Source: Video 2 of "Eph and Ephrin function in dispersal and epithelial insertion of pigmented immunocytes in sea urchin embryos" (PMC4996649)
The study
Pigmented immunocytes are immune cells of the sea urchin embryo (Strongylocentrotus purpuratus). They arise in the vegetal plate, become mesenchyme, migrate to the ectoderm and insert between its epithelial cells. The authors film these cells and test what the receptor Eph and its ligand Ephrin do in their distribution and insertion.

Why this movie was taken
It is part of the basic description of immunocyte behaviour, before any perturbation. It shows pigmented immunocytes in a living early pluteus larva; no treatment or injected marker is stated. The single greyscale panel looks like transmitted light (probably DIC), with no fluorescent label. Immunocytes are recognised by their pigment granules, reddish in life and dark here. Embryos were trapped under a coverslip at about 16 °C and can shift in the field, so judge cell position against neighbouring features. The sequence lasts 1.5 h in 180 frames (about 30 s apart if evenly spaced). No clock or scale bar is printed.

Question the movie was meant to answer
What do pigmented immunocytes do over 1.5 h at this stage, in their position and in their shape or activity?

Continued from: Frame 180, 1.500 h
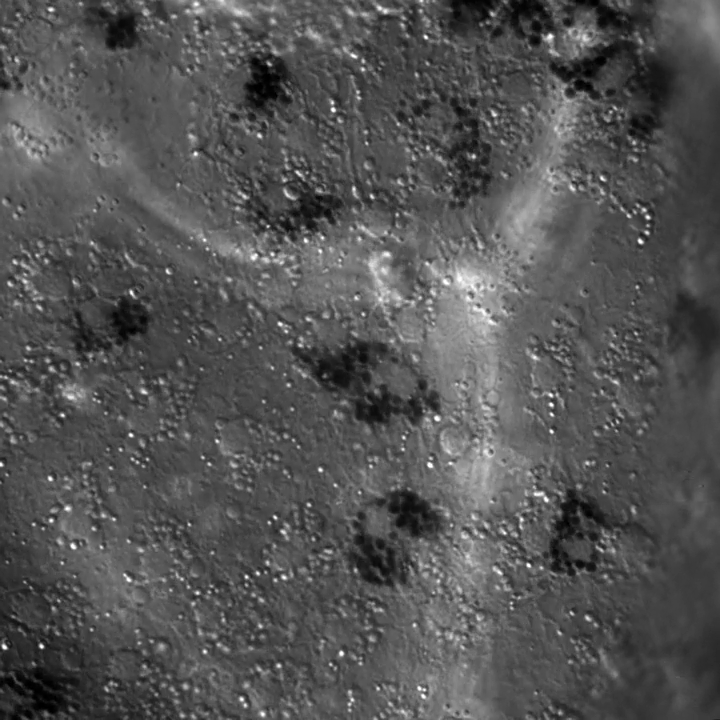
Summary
Pigmented immunocytes occupy the larval ectoderm as dispersed single cells and keep rearranging their granules, most of them staying near the same neighbours. From 0 to 0.22 h, granules opened and closed arcs in some cells while others compacted. Between about 0.3 and 0.47 h several cells gathered granules inward, and the upper cell rounded up, then crept slowly through the surrounding ectoderm, mostly before about 1.25 h. The cell low beside the long rod alternated between two lobes and partial rings throughout, first within two minutes of the start. The central cell extended a lower row toward the rod at about 0.8 h and largely kept it. The lower-right cell shortened through most of the movie, fastest between about 1.05 and 1.24 h, then held less than half its initial length as a small ring. Neighbours changed out of step, so control is probably local. Granules repeatedly reused old paths around clear centres that probably hold nuclei, either by cytoskeletal transport within the cell or by movement of its processes. Such activity would suit surveillance, but no microbe, wound or response to a target was visible.

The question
At this stage the immunocytes mainly stay in place and change shape or granule layout over minutes. Measured against ectoderm close by, the centres of most granule fields ended within about one and a half granule widths of where they began, which excludes migration past several cells. The upper cell is an exception: it moved about five granule widths, nearly its own width, with its clear area travelling along and ectoderm on all sides moving differently, so simple rotation of the larva does not explain it. A difference in depth is not excluded. The cell in the rod's crook extended about two granule widths toward the junction by 0.855 h and its rear followed partway, perhaps a small step. Slow movement fits reports that pigment cells are motile even in unchallenged larvae (PMC5660111). Activity is clear at 0.218, 0.469 and 1.047 h, but without a membrane label, true cell outline and insertion depth remain unknown.

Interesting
The lower-right cell's granule field shortens by more than half between 0 and 1.5 h, both ends drawing inward, and does not recover. It may be withdrawing processes or only recalling granules. I am confident of the shortening, less so that the whole chain was always one cell. In another movie of the same study an inserted immunocyte repeatedly extends and retracts a process within 30 min, so process movement is plausible here. Membrane and granule labels filmed together would decide.

The cell low beside the rod repeatedly switches between lobes and partial rings, and the cell beside the skeletal arm rebuilds its crown along the same path, where a fine granule-free line is visible at about 0.4 h. This could reflect a lasting cell margin or cytoskeletal tracks. Recurrence is fairly certain, the mechanism is not. Labelled microtubules and actin, with brief drug disruption of each, would test it.

An unpigmented body moves from the flank of the skeletal-arm cell to the skeletal junction in the first 20 minutes or so, one to two of its own lengths, then stays and changes from angular (0.469 h) to tapered (1.047 h) to ragged (1.500 h). It is probably a motile mesenchymal cell, perhaps an amoeboid blastocoelar immune cell (PMC5660111). I am fairly confident that it moves and reshapes, though focus contributes and the path is least clear midway. Its identity and any contact with immunocytes need cell-type markers and three-dimensional imaging.

